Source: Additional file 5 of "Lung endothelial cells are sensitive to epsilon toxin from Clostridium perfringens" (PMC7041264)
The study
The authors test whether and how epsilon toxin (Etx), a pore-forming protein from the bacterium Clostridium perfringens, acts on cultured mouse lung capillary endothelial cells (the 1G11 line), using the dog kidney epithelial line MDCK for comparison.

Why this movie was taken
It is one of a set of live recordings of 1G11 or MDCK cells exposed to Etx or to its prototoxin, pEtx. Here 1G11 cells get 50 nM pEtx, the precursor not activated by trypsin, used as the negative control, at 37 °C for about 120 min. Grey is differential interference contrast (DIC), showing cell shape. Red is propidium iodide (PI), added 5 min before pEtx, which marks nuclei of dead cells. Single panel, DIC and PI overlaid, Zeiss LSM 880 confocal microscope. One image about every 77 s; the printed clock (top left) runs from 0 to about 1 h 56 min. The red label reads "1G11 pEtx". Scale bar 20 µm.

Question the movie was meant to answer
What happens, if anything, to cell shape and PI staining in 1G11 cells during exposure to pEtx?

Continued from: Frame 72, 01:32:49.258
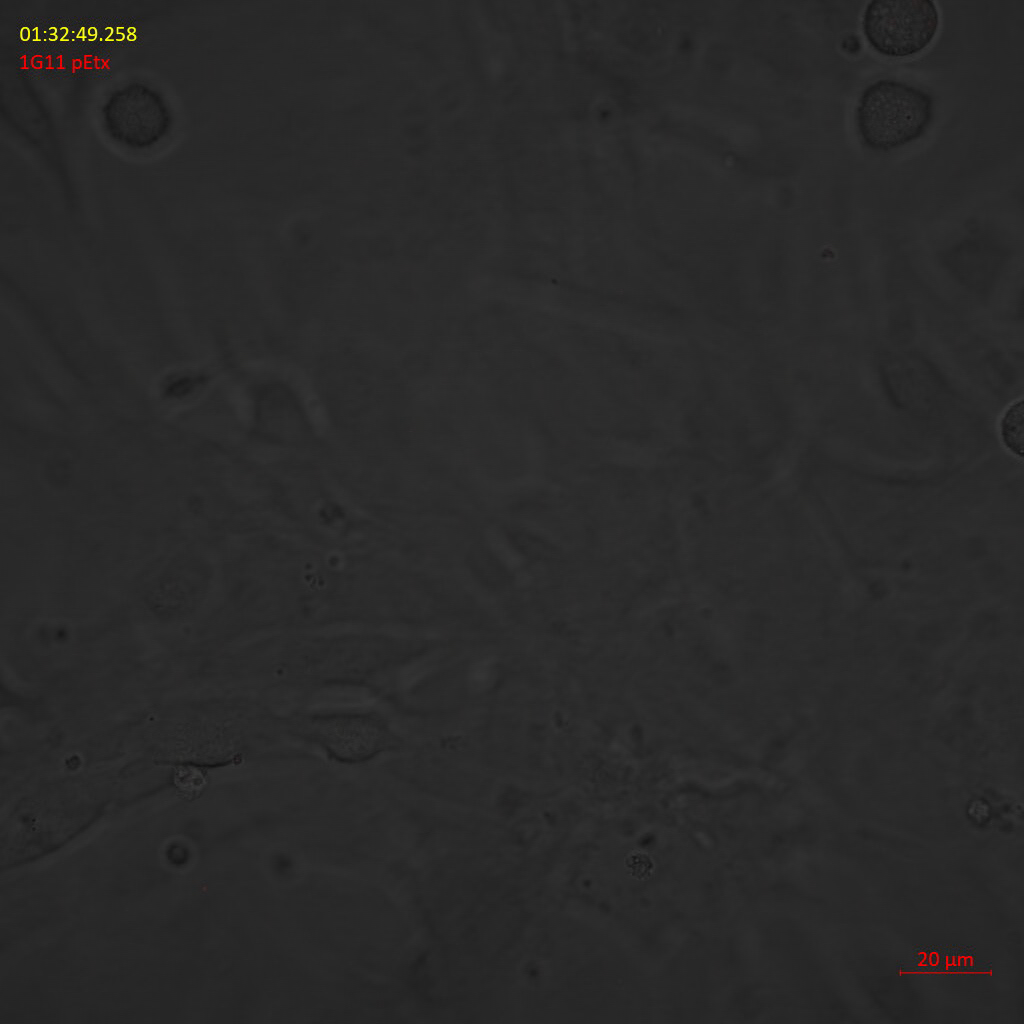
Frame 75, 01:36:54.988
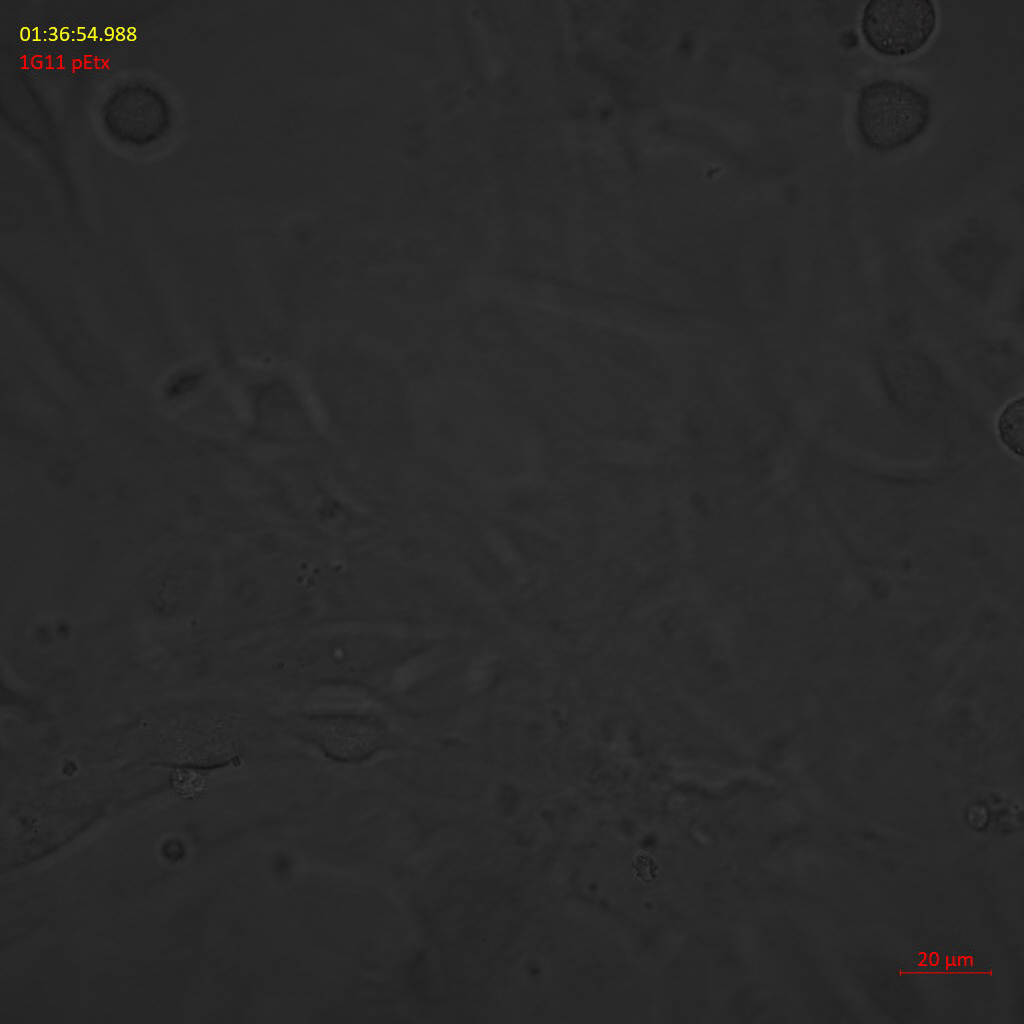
The endothelial cells remain sealed to PI at nearly 97 minutes, with no sign that the precursor is forming lethal pores. No nucleus fills, the rounded cells keep their diameters, and the granular bulge keeps its width and sharp lower margin. The upper-right cell still has its blunt triangular outline, so the slight blunting I noted last time has not led to full rounding.

A faint PI-positive ring about 3 µm wide appears over the flat sheet at 94 minutes and moves about 5 µm toward the bulge by the next image. By 97 minutes it is gone, and a PI-negative bright spot lies about 6 µm further along the same path. This is probably one loose particle changing focus, since the cells beneath it stay put.

The nearby granules again shift between compact and spread arrangements without growing, supporting mobile particles or vesicles over blebs. A vesicle cluster in the sheet becomes more irregular without enlarging, perhaps from focus or rearrangement.

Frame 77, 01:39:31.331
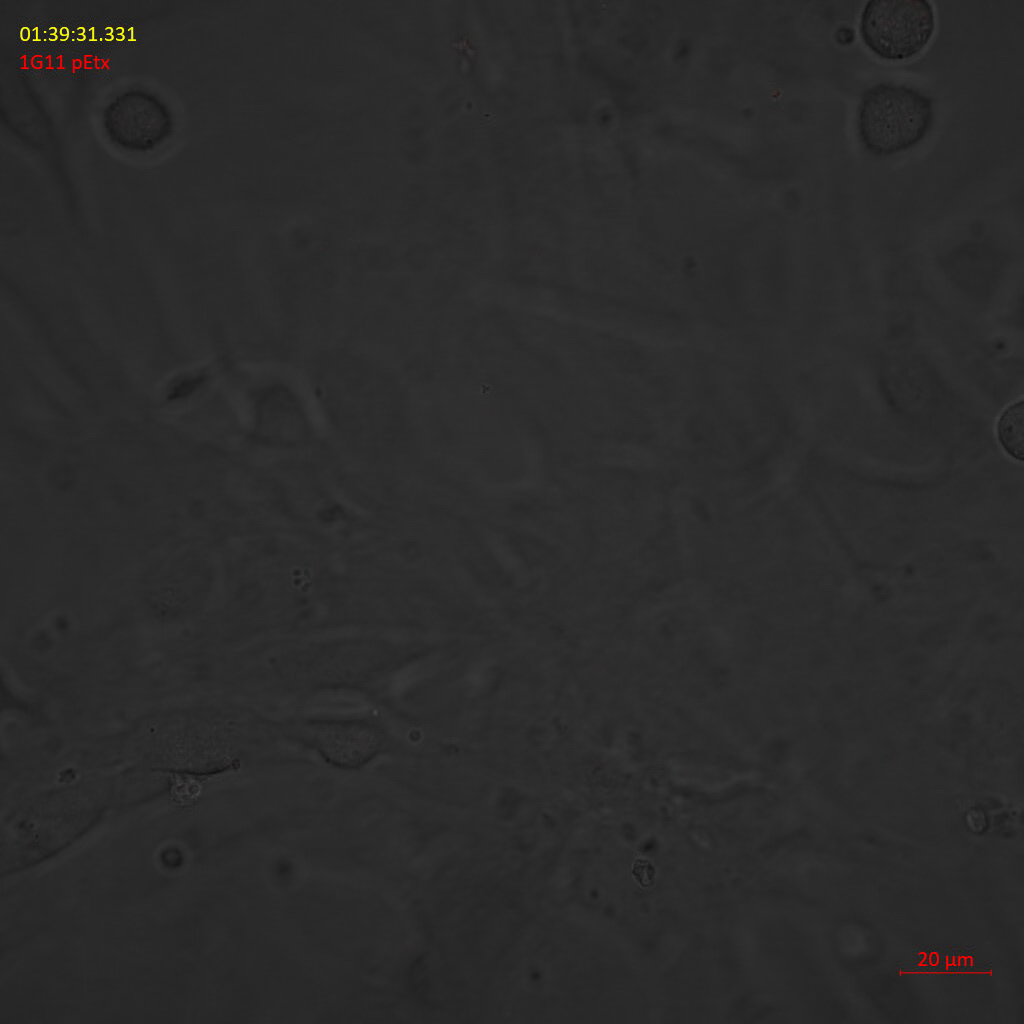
The endothelial cells remain sealed to PI at nearly 100 minutes, and the precursor still causes no visible swelling or blebbing. No nucleus fills, the rounded cells keep their diameters, and the granular bulge holds its width. All of them shift together by about 1 µm, so stage drift explains the movement better than crawling. The upper-right cell also keeps its blunt triangular shape, probably still held by local tension.

A faintly PI-positive ring appears beside the bulge at about 98 minutes. By the next image, a small PI-negative sphere lies about 10 µm farther out, while a bright spot remains near the ring's former place. Either could be the loose particle I followed earlier, so its identity is uncertain, but the bulge beside it shows no damage. New faint PI specks over the upper flat cells outline no nucleus and are probably debris. The granule cluster compacts again without growing, consistent with mobile particles or vesicles.

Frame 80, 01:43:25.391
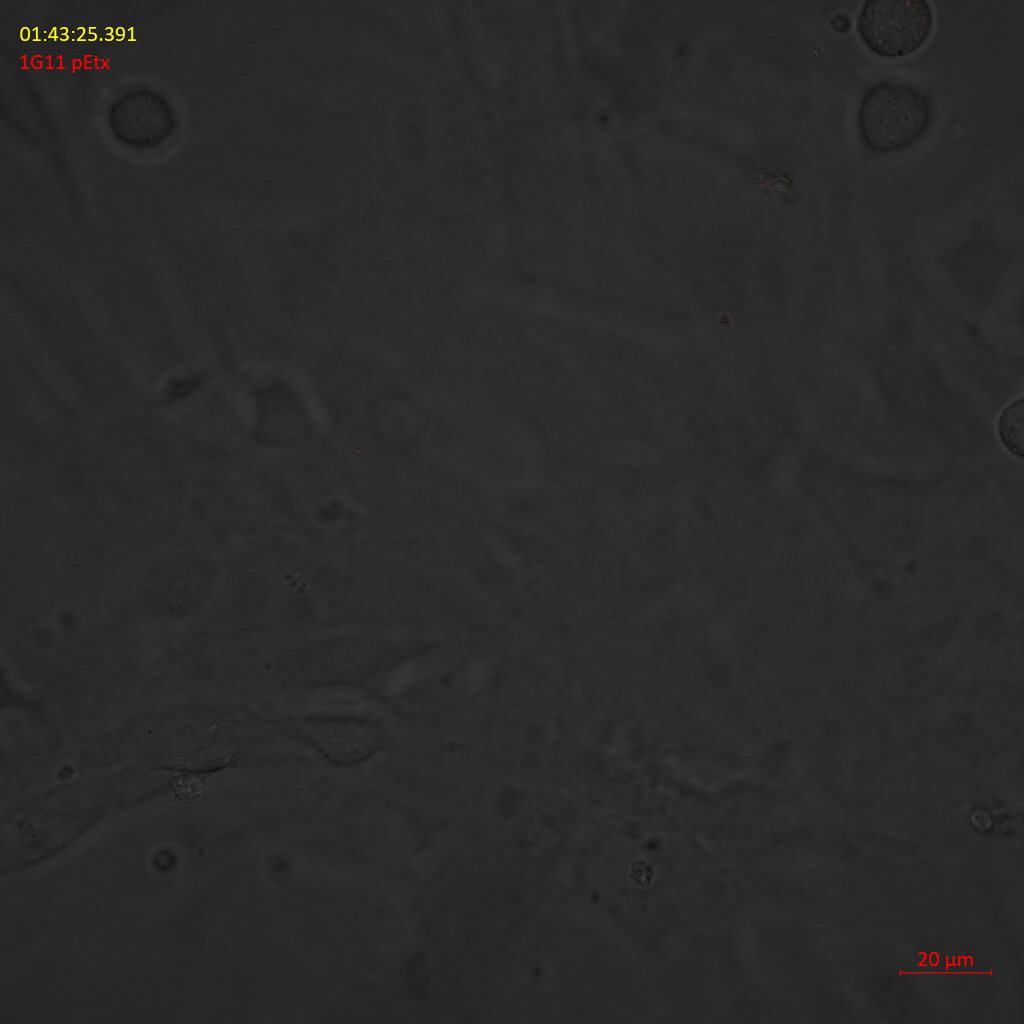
The endothelial cells stay sealed to PI past 103 minutes, still without the swelling that water entry through lethal pores would cause. The upper-left rounded cell remains about 13.5 µm wide, and the granular bulge keeps its width and sharp lower margin. The upper-right cell still has a blunt corner, so its attachment or cortical tension probably persists.

A ragged, faintly PI-positive clump about 8 µm wide appears below that cell only in the latest image. Its size approaches that of a small nucleus, but it is grainy, lacks a smooth nuclear outline, and no cell there swells or retracts beforehand. It is probably drifting debris, like the early clump, though only its persistence or movement can settle this.

The small sphere beside the bulge shifts about 3 µm and turns bright; a PI-positive ring of similar size then lies about 9 µm away, followed by a dark, PI-negative sphere about 3 µm farther on. This fits one loose particle whose PI signal shows only while it crosses the confocal section. The granule cluster again rearranges without growing. A wavy margin in the flat sheet looks less lens-like, perhaps from focus or slow edge movement.

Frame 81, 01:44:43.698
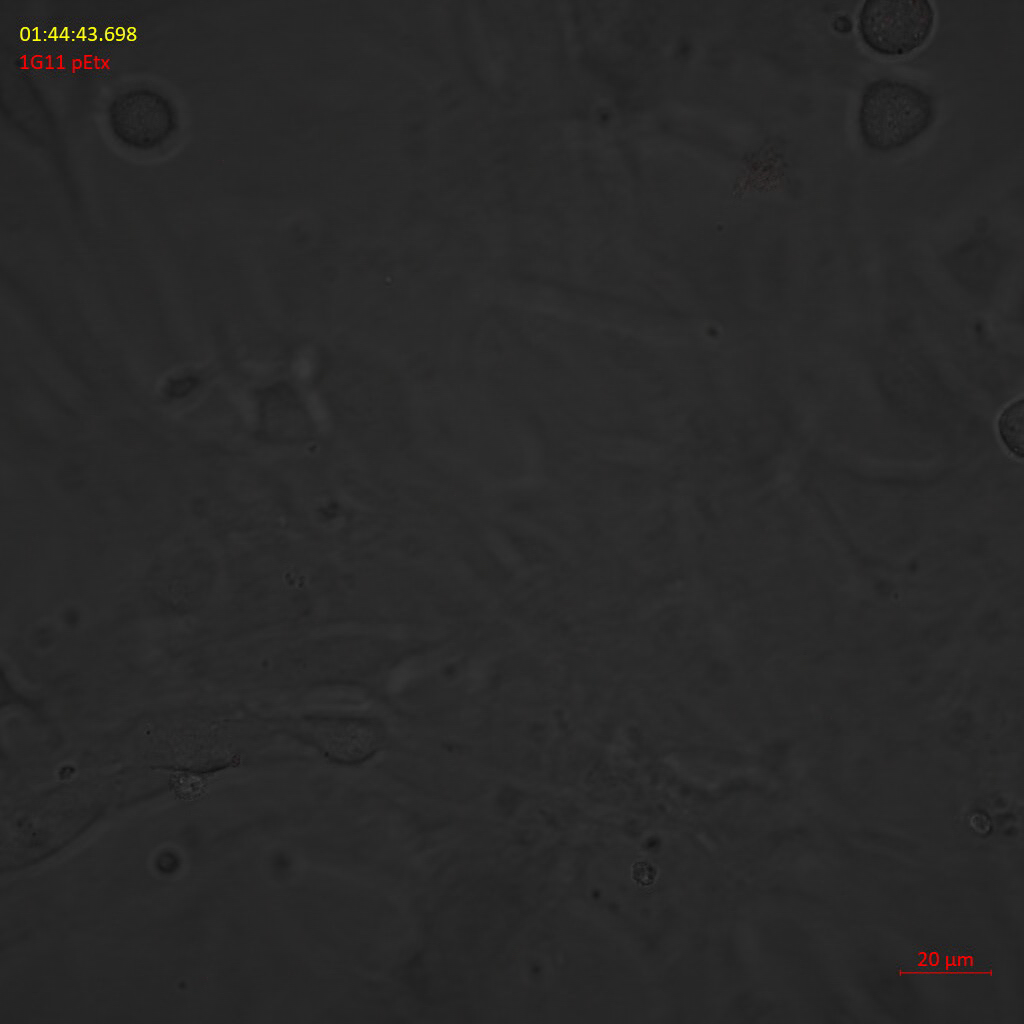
The endothelial cells remain sealed to PI at nearly 105 minutes. The PI-positive clump below the upper-right cell now looks like loose debris rather than a dying nucleus. Within 78 seconds it shifts about 3 µm, spreads from about 8 to 12 µm across and becomes more ragged, while nearby cell margins stay put. PI bound inside a dead nucleus should keep a compact outline and hold its place, so the clump is probably a loose aggregate, perhaps of cell remnants, turning or loosening over the sheet.

The rounded cells and granular bulge keep their size, still without the water entry expected from lethal pores. The upper-right cell's blunt corner looks slightly sharper, perhaps a small pull by its attachment, but one image cannot establish it. A bright spot appears at the corner of a polygonal outline in the flat sheet; it could be a thickened margin or a particle passing out of focus.

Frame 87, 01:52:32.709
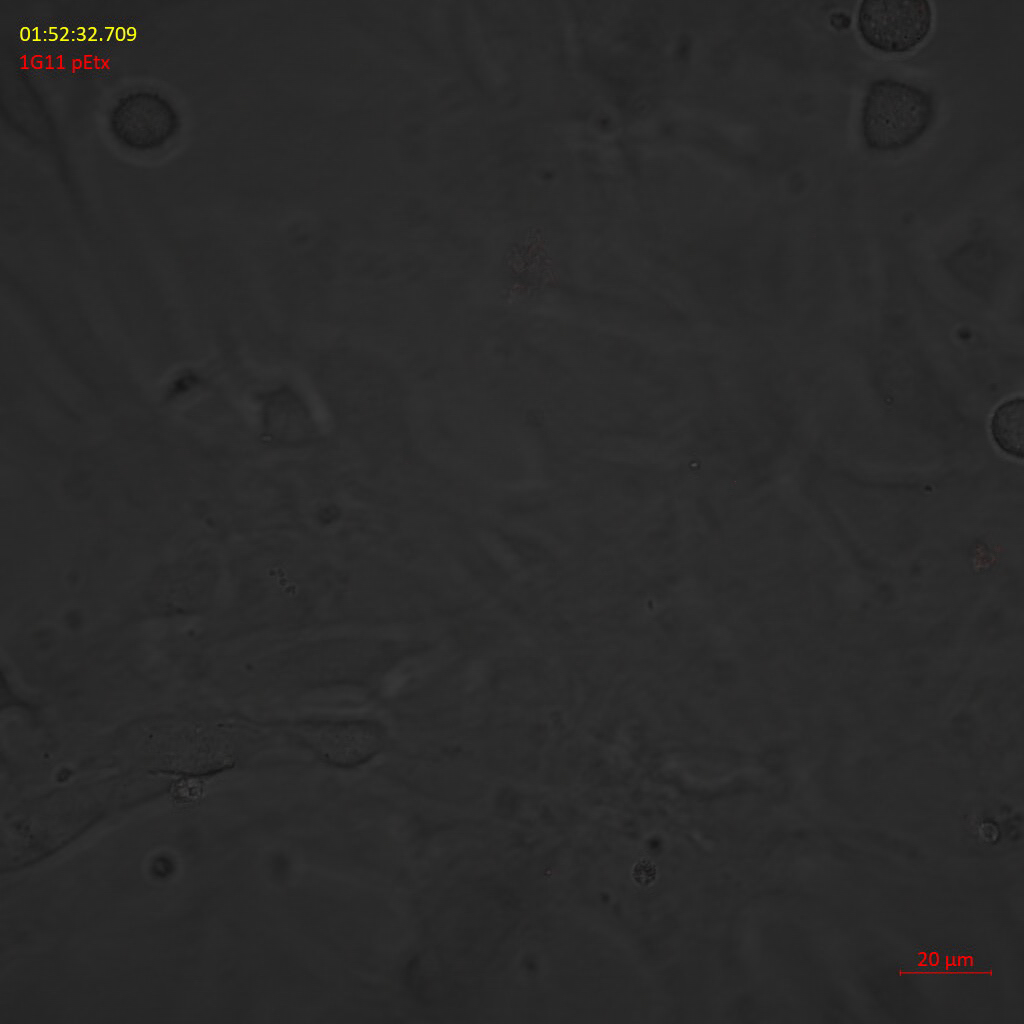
The endothelial cells remain sealed to PI at 112 minutes, near the end of the recording, so the precursor still shows no lethal pore activity. The PI-positive clump below the upper-right cell drifts step by step for about 50 µm over the flat sheet while cell margins stay put. This strongly supports a loose aggregate rather than a dying nucleus. A new ragged PI-positive patch near the right edge, about 5 µm wide, appears only in the latest image and is probably similar debris.

The bright spot at the corner of the polygonal outline moves away by about 20 µm per image, so it was a passing particle, not a thickened margin.

The upper-right cell gains a sharper corner without enlarging, probably from uneven cortical tension or a local attachment. The rounded cell at the right edge comes about 1.5 µm further into view but keeps its visible height, favouring a small shift over swelling. The granular bulge tapers slightly again, perhaps from tension or focus, with no blebs.

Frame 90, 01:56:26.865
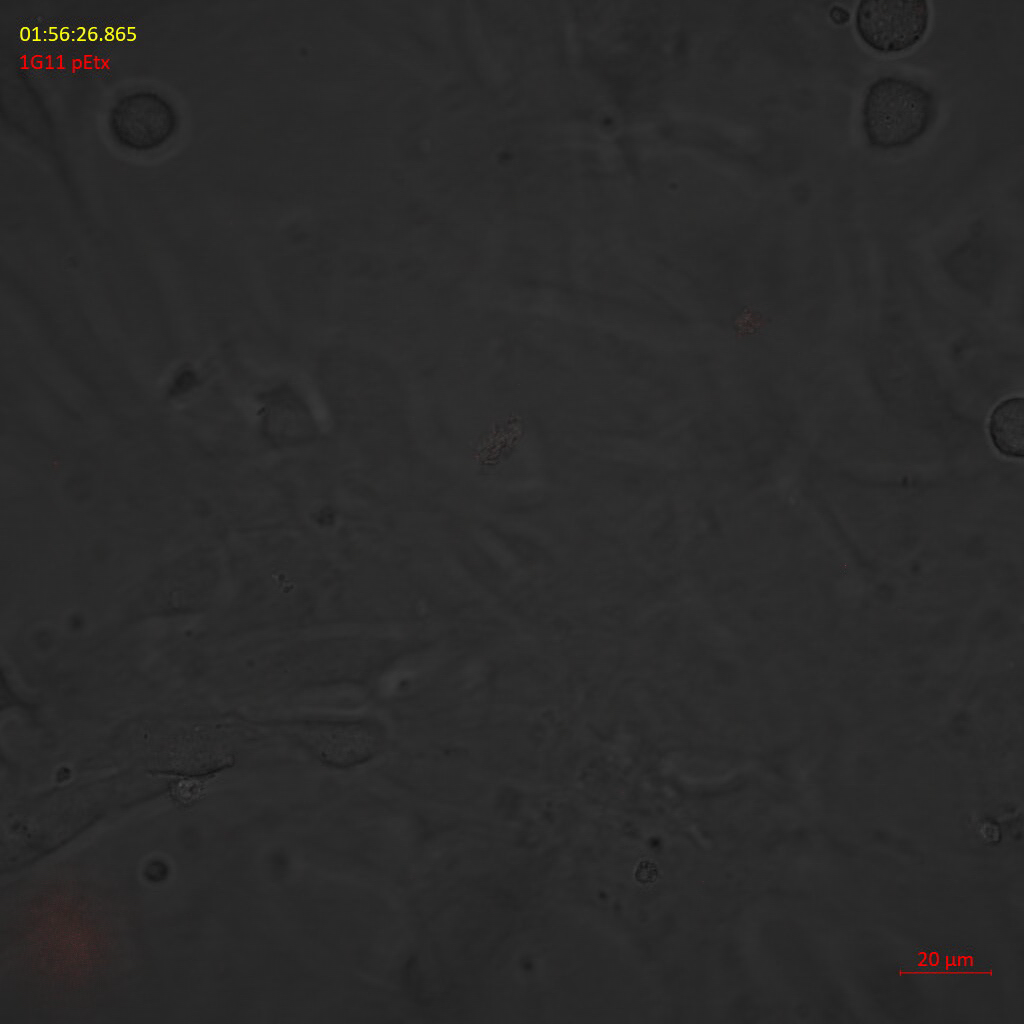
The endothelial cells end the recording at 116 minutes still sealed to PI in every nucleus that can be identified, without swelling or progressive blebbing. The upper-right cell keeps its blunt corners and does not enlarge, so an uneven cortex or local attachment probably still shapes it.

A diffuse PI-positive glow, nearly 20 µm wide at half its peak, appears at lower left only in the last image. Its soft edge suggests a dead cell or large fragment outside the focal plane; in the companion recording with activated toxin, some PI-filled cells give similar blurred glows. Cell outlines here do not change, but one image cannot exclude a local death.

The ragged clump drifts nearly 40 µm further. The smaller patch leaves the right edge, and what is probably the same one lies about 50 µm away in the next image, then drifts more slowly over cells that stay put; both behave like loose debris.

Overall, the precursor causes no widespread lethal permeabilisation in these cells, which also tolerate filming. This fits too little activation to form lethal pores, but PI exclusion cannot rule out receptor binding or milder effects.

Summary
These lung endothelial cells survive by keeping their plasma membranes sealed, which maintains ion gradients and volume and excludes PI. From other work, activated epsilon toxin breaks that seal by assembling heptameric pores; the prototoxin can bind but is inactive until proteases trim it [PMC3140917].

At 0 min most cells are flat, several are rounded, and no nucleus is filled with PI. Over the first hour the flat sheet loses about half its fine detail while the rounded cells stay comparatively crisp, so the focal plane probably rises through the sheet. During this time two tapered cells at upper right fade from view and a small round cell at left fades and becomes triangular, probably by respreading as well as by focus. A lens-shaped outline, possibly a gap in the sheet, shortens from about 23 to 14 µm by 41 min, and granular cell bodies gain sharp edges beside it, probably as their upper parts come into focus.

From 47 to 116 min the cells change little. The remaining rounded cells become angular or smooth without enlarging, probably as cortical tension and attachments shift, and the bulge tapers rather than swells. Weak, grainy signal stays over the uppermost rounded cell without filling a nucleus. Small particles turn PI-positive and negative as they drift, and ragged PI-positive clumps cross stationary cells. A diffuse PI-positive glow appears at lower left only in the last image.

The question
During about 116 min in 50 nM pEtx, the cells show slow, local shape changes but no widespread swelling, progressive blebbing or nuclear PI staining. Two rounded cells that can be measured throughout appear slightly narrower at the end, from about 15 to 13 µm and from 18 to 15 µm, the opposite of swelling; a higher focal plane or real shrinkage could explain it. Frames at 0, 47, 81 and 97 min show intact rounded cells and unstained nuclei. The frame at 116 min shows the same, apart from drifting clumps and the unresolved glow, which could be an out-of-focus dead cell.

The companion recording of 1G11 cells in activated Etx shows what a positive result looks like: about 20 bright, nucleus-sized PI objects by 55 min and about 45 near 118 min, against none here by the same measure. The movie therefore answers the question clearly for widespread lethal permeabilisation. It answers only partly for subtle shape effects, because focus drifts and there is no untreated comparison, and it cannot show whether pEtx binds.

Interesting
1. Some upper rounded cells stay round for nearly two hours without PI filling a nucleus. They could be delayed in mitosis or poorly attached. Persistence is clear; the cause is uncertain. Live DNA and tubulin labels, with untreated controls, would separate these.

2. The tapered pair joined by a thin thread elongates, flattens and fades from view between about 8 and 50 min. They may be daughters respreading after cytokinesis, or unrelated cells re-adhering. I am moderately confident of spreading, because nearby rounded cells stay in focus while these do not, but not of division. Filming from earlier as z-stacks, with midbody and focal-adhesion markers, would test this.

3. The lens-shaped outline shortens and then stalls as granular cell bodies sharpen beside it. Neighbouring cells may be closing a gap under actomyosin tension, but a focal plane rising past thick margins could produce the same picture and is at least as likely. Z-stacks with VE-cadherin and actin labels, if 1G11 cells form such junctions, would show whether it is a gap; myosin inhibition, with and without pEtx, would test tension and any sublethal effect.

